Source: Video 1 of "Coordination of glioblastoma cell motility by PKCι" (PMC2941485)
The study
The authors use time-lapse videomicroscopy of cultured human glioblastoma cells to ask what the atypical protein kinase PKCι does in them, comparing control cells with cells in which PKCι is depleted by a short hairpin RNA or inhibited by a peptide.

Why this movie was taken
It is the control. It shows U87MG human glioblastoma cells transduced with a retrovirus expressing a short hairpin RNA against green fluorescent protein, so PKCι is not targeted. Cells were plated sparsely on a live-imaging dish in complete medium at 37°C and 5% CO2. Single panel, phase contrast, 10× objective; there is no fluorescent marker, and grey levels and bright halos come from the phase optics. Images were taken every 5 min for 20 h. The file repeats frames (752 frames, about 221 distinct). No clock or scale bar is visible in the first and last frames.

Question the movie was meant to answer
How do control cells change shape, move and otherwise behave over the recording, and how do individual cells differ?

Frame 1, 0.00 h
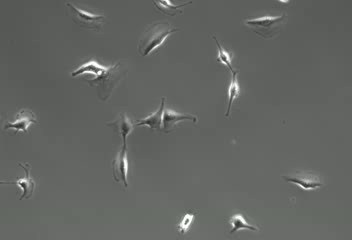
U87MG glioblastoma cells crawl as single, mesenchymal-type cells. In such cells, Rac- and Arp2/3-driven actin assembly pushes out a thin lamellipodium, integrin adhesions grip the dish, and RhoA/ROCK-driven myosin II contraction pulls up the rear and tail. The balance between protrusion and contraction sets cell shape. PKCι, an atypical kinase that works with Par6 in polarity complexes, may tune that balance. Here the hairpin targets GFP, so PKCι should be intact, and the movie gives the baseline for shape, motility and any divisions or deaths.

The sparse cells are already attached and mostly polarized, but in different ways and with no shared direction. Several, including those along the top and one at lower right, spread a faint, fan-like lamella from one long side of a thick, curved body, a crescent form that suggests crawling broadside, lamella first. Others are spindles or branched cells with narrow processes, probably extending or failing to retract tails. Some touch: two spindles meet tip to tip, perhaps as recent sisters, and four cells form a loose central chain. One compact, very bright cell at the bottom has little spread cytoplasm; it could be entering or leaving mitosis, poorly attached or dying. A single frame cannot show which cells are moving.

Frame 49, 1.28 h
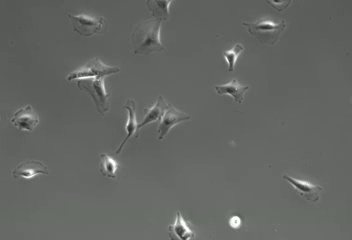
The control cells change shape faster than they travel, rebuilding lamellae and pulling in processes within tens of minutes while most shift by less than a body length. The two tip-to-tip spindles part early, withdraw their long processes and become short, several-pointed cells. The lower cell of the central chain also lets go, leaving its neighbour with a thin tail. Released adhesion plus myosin II contraction probably drives both separations.

Polarity is changeable: the lower-right crescent loses its original lamella, protrudes from the opposite side, then narrows into a spindle with one broad end, so its crescent shape did not predict sustained travel. The lower-left cell does the reverse, exchanging branches for a single fan, while the upper-right crescent keeps its front.

The branched cell at the bottom rounds up between 0.43 and 0.64 h and stays round, as in mitotic entry, though detachment remains possible. Its bright neighbour instead re-spreads as one visible cell, arguing against death or entry into mitosis there.

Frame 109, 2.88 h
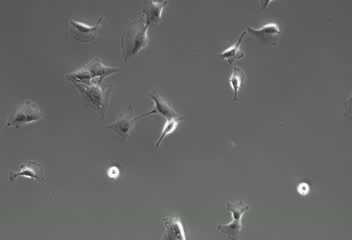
The rounded cell at the bottom completes mitosis, settling the earlier doubt about detachment. It is two bright bodies by 1.49 h, under an hour after rounding, so anaphase and furrow ingression fall after 1.28 h. The daughters flatten from about 2.35 h and by 2.88 h form spread cells still joined at a narrow waist, probably by a midbody bridge, as integrin adhesions rebuild.

Two more cells round up: the one released from the central chain by 2.08 h, and the lower-right cell by 2.56 h. Both narrow, then become smooth spheres, as expected when mitotic entry dismantles adhesions and raises cortical tension. Neither has divided yet.

Interphase cells keep remodelling. In the chain, the left cell withdraws its long tail by about 1.9 h and flattens, while its neighbour's link to it thins. The upper-right crescent holds its shape until about 2.7 h, then retracts one end, leaving a lopsided cell with a single tail. It could be repolarizing or beginning to round for mitosis; one retracted end does not tell which.

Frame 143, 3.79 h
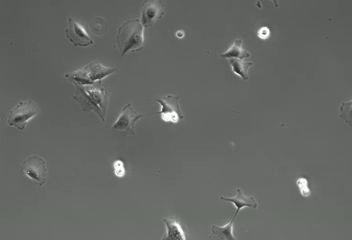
Mitosis dominates this interval, and the control cells complete it on similar schedules. The two spheres waiting at 2.88 h divide almost together, both as paired bodies by 3.41 h (the cell released from the chain elongating first, at 3.30 h), within about 50-80 min of rounding. The right-hand cell of the chain rounds by 3.04 h and is double by 3.57 h, only about half an hour later, while touching its spread neighbour. The upper-right crescent folds its lamella into the body and is nearly spherical by 3.5 h, leaving a short retraction process, so its lopsided shape was probably early mitotic rounding.

The bottom daughters crawl apart, drawing their bridge into a thread; abscission is not yet evident, about two hours after furrowing.

Among interphase cells, the lower of the upper-right pair advances lamella-first to contact its neighbour by 3.17 h, its tail thinning before retracting by 3.5 h, probably as myosin tension overcomes rear adhesion. The lower-left cell likewise pulls in its tail and becomes a fan. A small round body drifting in is probably unattached.

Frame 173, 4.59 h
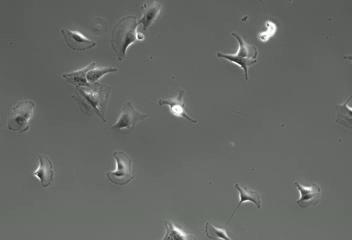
The control cells are leaving mitosis on a repeatable schedule, probably as falling CDK1 activity lets adhesions and Rac-driven lamellae rebuild. The daughters of the lower chain cell and the lower-right cell flatten around 4.2-4.3 h, roughly 50 min after dividing, like the first pair; each pair stays together and spreads broad lamellae. The upper-right sphere elongates by 4.10 h, in probable anaphase, is a dumbbell by 4.21 h and blebs strongly by 4.32 h as cortical tension outruns membrane-cortex attachment, then becomes two joined bodies.

The daughters of the right-hand chain cell, double since 3.57 h, behave differently. They press against their shrinking spread neighbour instead of flattening, and by 4.59 h cells and neighbour form one compact, bright mass with several arms, so their borders can no longer be followed.

The bottom daughters stay tethered about three hours after furrowing, their bridge drawn thinner. In interphase, the lower-left fan sharpens into a crescent and advances lamella-first, while the touching upper-right pair overlap and stretch long, concave-sided arms, suggesting contraction between anchored tips. The floating round body lodges against a spread cell.

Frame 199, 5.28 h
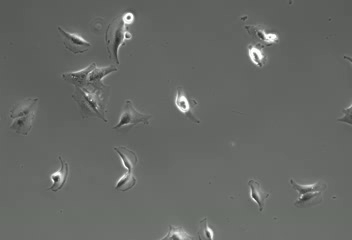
The bottom daughters have probably completed abscission. Their bridge is still stretched at 5.04 h but gone by 5.17 h, about 3.6 h after furrowing, and both cells shorten at about that time. Traction may have broken it, as ESCRT-driven cutting cannot be seen here.

The lower chain cell's daughters now pull apart into two outward-facing fans joined at a waist, while the lower-right sisters stay side by side. The upper-right daughters respread unequally: one flattens from about 4.8 h, the other stays compact.

The touching upper-right pair collapse suddenly. Their arms shorten slowly until 5.04 h, then by 5.11 h only a compact, bright body remains, consistent with anchored tips letting go under myosin tension; whether both cells lie within it is unclear.

The top cell beside the crescent becomes a sphere by about 5 h, probably entering mitosis. The lower-left crescent keeps advancing lamella-first. The bright mass made of the right-hand chain cell's daughters and their neighbour withdraws an arm but stays compact, so these daughters have not visibly re-spread about 1.7 h after dividing.

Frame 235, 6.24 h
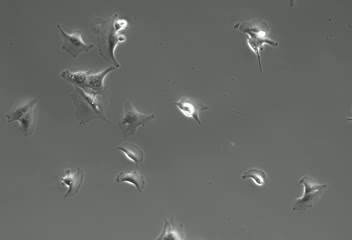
The control cells add another division. The sphere beside the top crescent elongates by 5.59 h and is two bright bodies by 5.70 h, about 45 min after it was first seen round, while the lodged floating body stays a separate small ring. Its timing fits the earlier mitoses; one daughter starts to dim and open from about 6.1 h, the other stays compact.

The compact body beside the upper-right daughters re-spreads abruptly between 5.44 and 5.60 h and then draws out a thin tail, which argues that its collapse was reversible loss of grip, not death. It looks like one cell, though overlap could hide another.

The lower chain cell's daughters draw their waist into a thin thread by 6.08 h, still tethered nearly three hours after dividing, while the lower one turns its lamella and so reorients its front. A motile cell near the lower-right sisters shows the crawling cycle clearly: its front fans out as its tail lengthens to 6.08 h, then the tail retracts by 6.24 h, probably when myosin tension breaks rear adhesions. The lower-left crescent narrows, then refans and advances in the same direction, so its polarity survives a temporary loss of shape. The bright mid-field mass flattens partly and recompacts, still hiding its daughter cells' borders.

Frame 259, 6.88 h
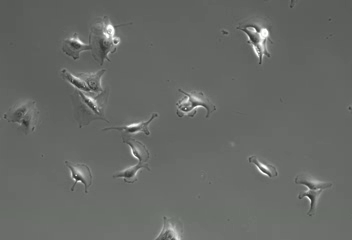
The control cells keep swapping between stretched and compact shapes, and the quickest changes are releases. In the spread group below the top crescent, the right-hand cell's long arm holds to 6.34 h but is gone by 6.39 h, leaving a straight edge, probably because tip adhesions yielded to myosin tension; a short point regrows by 6.67 h. The flat, star-shaped left chain cell narrows between 6.56 and 6.67 h into a thick spindle trailing a tail, which could be repolarization or pre-mitotic retraction. The bright mid-field mass does the opposite, spreading a ruffled, scalloped margin by 6.67 h, so its cells are viable, though their borders still overlap.

The tethered sisters reverse their separation: the upper one compacts, then re-spreads and meets the lower by 6.67 h. The top crescent sends ruffles from its former rear and touches its neighbour.

The two daughters beside that crescent recover unequally, over 1.1 h after dividing. One has dimmed and opened while the other stays bright, and a thin straight process extends from them by 6.66 h. The lodged floating body remains a separate small ring.

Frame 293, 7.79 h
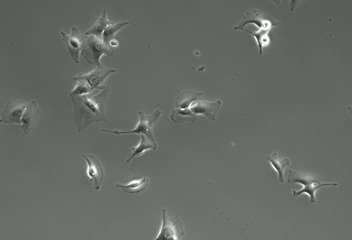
The lower chain cell's daughters finally separate. From 7.17 h the lower one crawls away lamella-first, drawing their link into a thread that persists at 7.63 h and is gone by 7.79 h, over four hours after dividing. Traction may have snapped it, though ESCRT-driven abscission could have come first. The upper sister now protrudes toward its stellate neighbour, which has re-spread from a spindle, so that narrowing was remodelling, not mitotic entry.

In the top-left cluster, the daughters born at 5.7 h flatten into two pointed cells by 7.2 h, a late re-spreading, while the small ringed body stays separate. The bright mid-field mass opens into three flat cells with clear borders. Only two cells stood there before the rounding at 3.04 h, so the right-hand chain cell did divide and its daughters simply re-spread some four hours later.

At upper right, a smooth sphere forms between 7.2 and 7.5 h against an armed cell whose processes stay anchored, as if one of the touching pair rounds while the other keeps its grip; mitosis is a likely reason. The lower-left crescent retracts its rear processes while advancing, so protrusion and rear release remain coupled.

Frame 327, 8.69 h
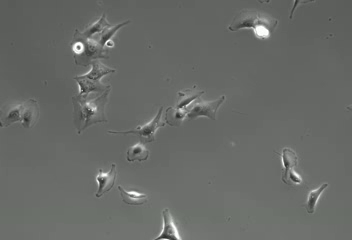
The control cells keep one protrusive edge while their rears stick and release. The two crescents below the chain retain their fronts. The left one draws out a trailing process from 8.08 h and pulls it in between 8.53 and 8.69 h, the rear-release step seen earlier, while the right one advances lamella-first. The lower stellate cell switches polarity: by 7.95 h its pointed process gives way to a ruffled lamella, and it then largely separates from its neighbour. That neighbour narrows its front into a spike while its tail stays anchored.

In the top-left cluster, the outer cell narrows by 8.08 h and is a sphere by 8.20 h, probably entering mitosis, though undivided.

At lower right, the stellate body resolves into two cells. One links to a third, then the linear trio parts by 8.69 h.

At upper right, the slower daughter of the crescent division finally opens, its bright ring darkening from 7.9 h and flat by about 8.5 h, some four hours after it formed and well over three after its sister spread. Below it, the smooth sphere persists to 8.15 h; the armed cell beside it then pulls in all its processes by 8.26 h, and the two merge into one very bright oval mass. Mitosis and lost grip may both be at work there.

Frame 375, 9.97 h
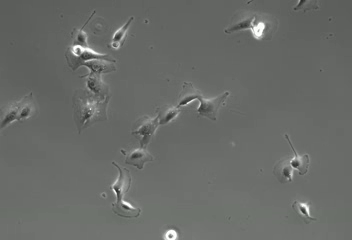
The control cells add another division and a new rounding. The top-left sphere is two bright lobes by 8.89 h, about 40 min after it was first seen round, consistent with furrowing. The pair stays compact until partial flattening at 9.97 h, as adhesions presumably rebuild. At the bottom, the triangular cell rounds between 9.0 and 9.16 h and stays spherical, probably in mitosis but undivided. The very bright upper-right mass, which took in two cells, becomes lobed by 9.3 h and remains irregular, which fits division or blebbing, so its fate stays open.

Elsewhere, traction and rear release dominate. In the top-left cluster, the sisters born at 5.7 h crawl apart and reveal a thread between them from about 9.1 h; it persists at 9.76 h and is gone by 9.91 h, so this is probably another late bridge, lost about 4.2 h after division. The lowest right-hand cell fans out, thins its tail and retracts it by 9.64 h, while a neighbour draws out a long tail. The chain cell withdraws its process after 9.55 h as its neighbours link up around it, and the two lower crescents meet without losing their lamellae.

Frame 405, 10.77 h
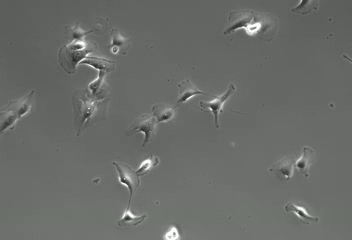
The control cells add another mitosis while interphase cells release, contract and re-spread. The bottom sphere is still single at 10.24 h and two bright bodies by 10.37 h, about 1 to 1.5 h after rounding, so anaphase and furrowing fit the earlier timing; the daughters have not flattened.

The two lower crescents pull apart after their contact, drawing the link into a thin strand from 10.37 h while their lamellae persist, which suggests adhesion at the contact resists opposed traction. The cell below the chain lets go of its neighbour by about 10.37 h, then narrows into a thick, bright spindle; this could be lost grip or pre-mitotic rounding. The right-hand chain cell draws its sheet into three anchored arms by 10.51 h, as expected if contraction outpaces protrusion.

Rear release stays abrupt: the lower-right cell's long tail lasts to 10.51 h and is gone by 10.64 h. In the top-left cluster, two cells shorten their processes and then fan out. The bright upper-right body remains lobed without spreading, its fate unresolved.

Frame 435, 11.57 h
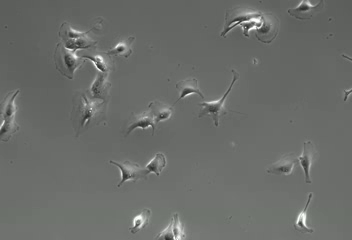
The control cells continue to recover from mitosis and from lost grip on a predictable course. The bottom daughters keep their compact form until about 10.91 h and are flat, pointed cells lying side by side by 11.17 h, some 50 min after dividing, like most earlier pairs. The lobed upper-right body, compact for about three hours, dims and sends out feet from 11.31 h. It is therefore viable, which argues against death, though whether it divided is still unclear.

The strand between the two lower crescents holds to 11.04 h and is gone by 11.17 h. The upper cell pulls in its tail and re-spreads, while the freed lower one becomes a spindle and then compacts, so traction and adhesion had kept them stretched. The thick spindle beside them opens a ruffled lamella, so it was not rounding for mitosis.

The right-hand chain cell loses its neighbour's process by 11.17 h, then lengthens one arm. The lower-right spindle bends, then turns its long axis, exchanging one tail for another.

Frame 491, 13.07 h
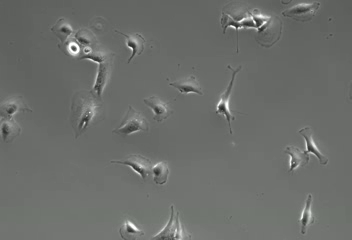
The control cells enter another mitosis while interphase neighbours let go and rebuild lamellae. In the top-left cluster, the lower-left cell is still flat at 12.08 h and a bright, smooth sphere by 12.32 h, as expected when mitotic entry dissolves adhesions and raises cortical tension. It remains undivided at 13.07 h, within the roughly hour-long rounding of earlier divisions. A small ringed body appears beside it by 12.83 h, as the bright body on the neighbouring cell disappears; it is probably that body shifting, not a daughter.

In the chain, the left and middle cells draw their contact into a narrow bridge by 12.32 h that is gone by 13.07 h; both then show broad, ruffled lamellae, consistent with traction overcoming adhesion. The right-hand chain cell pulls in its side arm by 12.32 h while its forked long arm stays anchored and the opposite arm lengthens, leaving a bipolar spindle.

The cell right of the top-left cluster releases it by 12.56 h and becomes a crescent facing away. At upper right, the once-compact body keeps spreading, and a thin process grows out beneath it by 12.56 h.

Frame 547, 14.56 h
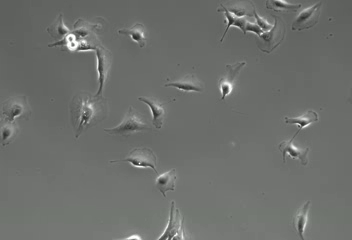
The control cells add a further division, while contracting neighbours release their rears and move toward whichever end still grips. The top-left sphere is two bright bodies by 13.16 h, about 50 min after it was first seen fully round, so anaphase and furrowing again fit the shared timing. The daughters remain compact 1.4 h later, so they are re-spreading more slowly than most earlier pairs.

The right-hand chain cell thins its lower tail until 14.11 h, then loses most of it by 14.17 h; only a curled wisp is left on the dish, itself gone by 14.27 h. Short spikes persist at the rear while the body is drawn toward the forked end, which broadens into a lamella. Rear adhesions probably yielded to myosin tension while the front held.

At upper right the re-spread group can now be outlined as at least five cells. Four were visible there before it compacted and none has crawled in, so one probably divided unseen within the bright mass.

At right, the upper cell's long tail is gone by 14.05 h. It then advances behind a new fan, drawing its neighbour link into a strand. The lower-left crescent and the fan that had been the thick spindle likewise pull apart but stay tethered. The lower-right spindle shortens by 13.57 h and re-extends without dividing.

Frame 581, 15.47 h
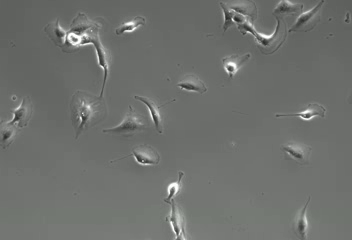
The control cells keep breaking contacts, and how each cell reshapes depends on which adhesions still hold. The tether between the lower-left crescent and the fan beside it survives, very thin, at 14.85 h and is gone by 15.01 h. The crescent keeps its lamella but thins its opposite tail to a fibre, while the freed fan narrows and by 15.47 h is bright and compact with two anchored processes. Lost tension or early mitotic rounding could explain this; it is not yet a sphere.

The right-hand pair also separates by about 15.0 h. The lower cell flattens, while the upper one draws out a long tail by 15.47 h, probably because the rear stays anchored as the front advances. The right-hand chain cell's compact body keeps moving toward its forked, lamella-bearing end with a short spike still trailing, supporting front-anchored contraction.

In the top-left cluster, the paired bright bodies merge into one bright ring from about 15.2 h. One daughter has probably begun flattening, about two hours after division, though overlap prevents certainty.

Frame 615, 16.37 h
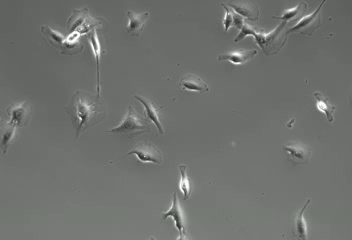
The control cells spend this interval releasing rears and re-spreading, with no new division visible. The upper cell of the separated right-hand pair keeps its long tail to about 15.7 h and loses it by 15.87 h. The body then turns bright and compact while its former lamella narrows into two anchored ends across the old axis. Loss of rear grip under myosin tension probably lets the cell recoil and repolarize.

The right-hand chain cell repeats the cycle with its trailing spike, which lengthens as the body moves toward the lamella and then disappears between 16.30 and 16.35 h, leaving a bipolar spindle.

The freed fan lets go of the cell beneath it by about 16.08 h and stays a spindle, making mitotic rounding less likely. Its former partner, the lower-left crescent, keeps a very fine tail that still runs to a small adherent tip, so that rear is stretched but not released.

At upper right, the crescent's concave rear loosens from 16.08 h and the cell becomes triangular. The spindle beside the top-left cluster shortens, then spreads into a flat, several-pointed cell by 16.37 h.

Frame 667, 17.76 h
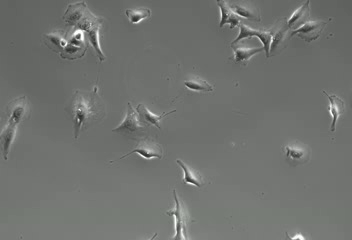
The control cells keep releasing and repolarizing, with no new division visible. The spindle stretched between the top-left cluster and the stellate cell draws its body toward the cluster, thins its long tail to a thread by 17.3 h and leaves a small swelling of the tail beside the stellate cell. Its adhesions there probably outlast the membrane tether as myosin tension pulls.

The recoiled right-hand cell flattens by 16.61 h, recompacts, then from 17.31 h pushes a fan from one long side while both ends stay anchored, rebuilding a crescent as expected of local Rac-driven protrusion. The right-hand chain cell, having crawled about four rounded-cell diameters from mid-field since 13.8 h, contacts the upper-right cluster by 17.07 h, ruffles, and retracts its opposite process by 17.76 h, so a lone migrating cell joins a group.

In the top-left cluster, the bright ring opens into flat cells from 17.31 h, suggesting very late re-spreading after division. The freed lower spindle gains a broad front and a tail, so it was not rounding for mitosis. The lower-left crescent's fine tail thickens again near the body while its tip stays anchored.

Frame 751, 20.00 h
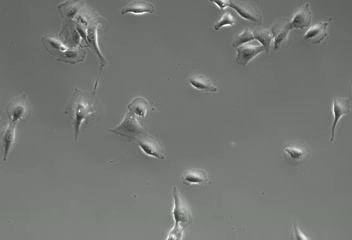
The control cells end the recording as they spent much of it, shedding rears and rebuilding fronts; no new division is visible, the last being at about 13.2 h. The cell beside the triangular chain cell splits its tail by 18.13 h and loses it by 18.51 h, leaving a fragment. It then gradually opens a ruffled lamella at its opposite end, as expected when rear release lets the surviving front dominate.

The lower-left crescent, now near mid-field, thins its tail until about 19.1 h and sheds it by 19.4 h, leaving a fibre on the dish, while its former partner turns from spindle to broadside crescent. The right-edge crescent does the reverse, becoming a fan with one tail.

In the top-left cluster the bright daughter region finishes flattening around 18.9 h. The tail swelling beside the stellate cell rounds up and then, from about 19.2 h, lengthens into a spike continuous with that cell's margin, so the stellate cell may be protruding along the old tether; the former spindle sends a fine process toward it by 20.00 h. At upper right, neighbours separate and shorten.

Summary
U87MG cells crawl by linking a protrusive lamella to contraction and rear release. Actin assembly and integrin turnover probably extend the front, while myosin II tension pulls on sticky tails. The sparse cells of 0.00 h kept exchanging spindle, crescent, fan and stellate forms. Tails usually thinned slowly and then let go within about 5-15 min, as at 6.24, 8.69, 10.64, 14.17 and 16.37 h. Contacts between neighbours likewise stretched into strands before parting (11.17, 15.01 h).

Mitosis interrupted this cycle. At least nine divisions are seen, at about 1.5, 3.4, 3.4, 3.6, 4.2, 5.7, 8.9, 10.3 and 13.2 h. A tenth probably happened inside the bright upper-right mass that compacted at 8.3 h, because at least five cells spread there by 14 h where four had been. Cells rounded roughly 30-80 min before two bodies appeared. Many daughters flattened within about an hour, but others took two to four, and three sister pairs stayed linked for about 3.6-4.3 h. I saw no clear death: several compact, bright cells re-spread. By 20.00 h, crowded clusters and isolated migrating cells coexisted.

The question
The movie answers it partly. It clearly shows that control cells change shape continually, move singly, make and break contacts, divide and survive. Individuals differ strongly. The lower-left crescent kept its lamella leading and travelled about five rounded-cell diameters between 3.8 and 8.5 h, then almost stopped after 15 h. The right-hand chain cell rebuilt its front, crossed about four diameters from 13.8 to 17.0 h and joined the upper-right cluster. The large stellate cell remained broadly spread and shifted less than one diameter from 8.69 to 20.00 h, while the right-hand spindles repeatedly switched fronts. Without a scale I cannot give speeds in micrometres; overlap and cells crossing the field edge obscure some identities. PKCι's role cannot be judged from this control alone.

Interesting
1. Daughters recover at very different rates, even within a pair: one upper-right daughter flattened from 4.8 h, its sister only from 7.9 h. Three bridges lasted over 3.5 h. In HeLa cells, pulling on the bridge delays abscission instead of causing it (PMC9730121), so crawling apart could prolong these links; slow adhesion recovery is another possibility. I am confident about the variation, not its cause. Imaging histone, tubulin, paxillin and ESCRT-III markers with traction measurements would distinguish these.

2. Retracting cells leave fibres or fragments (14.17, 18.51, 19.4 h), the first lasting only minutes. A swelling formed on a tail at about 16.4 h stayed beside the stellate cell, and a spike grew there from about 19.2 h. Swellings on retraction fibres are known as migrasomes in other cells (PMC9786993), but nothing here identifies one. Remnants could guide later protrusions: their presence is moderately certain, guidance speculative. Membrane, integrin and tetraspanin labels, plus laser removal of remnants, could test it.

3. Six of the nine divisions seen occur by 5.7 h, and none is seen after 13.2 h. Plating synchrony, light exposure, crowding or chance could explain this; the sample is small, one division was probably hidden, and cells cross the field edge. FUCCI reporters, many fields and altered light dose or plating density would help separate these.

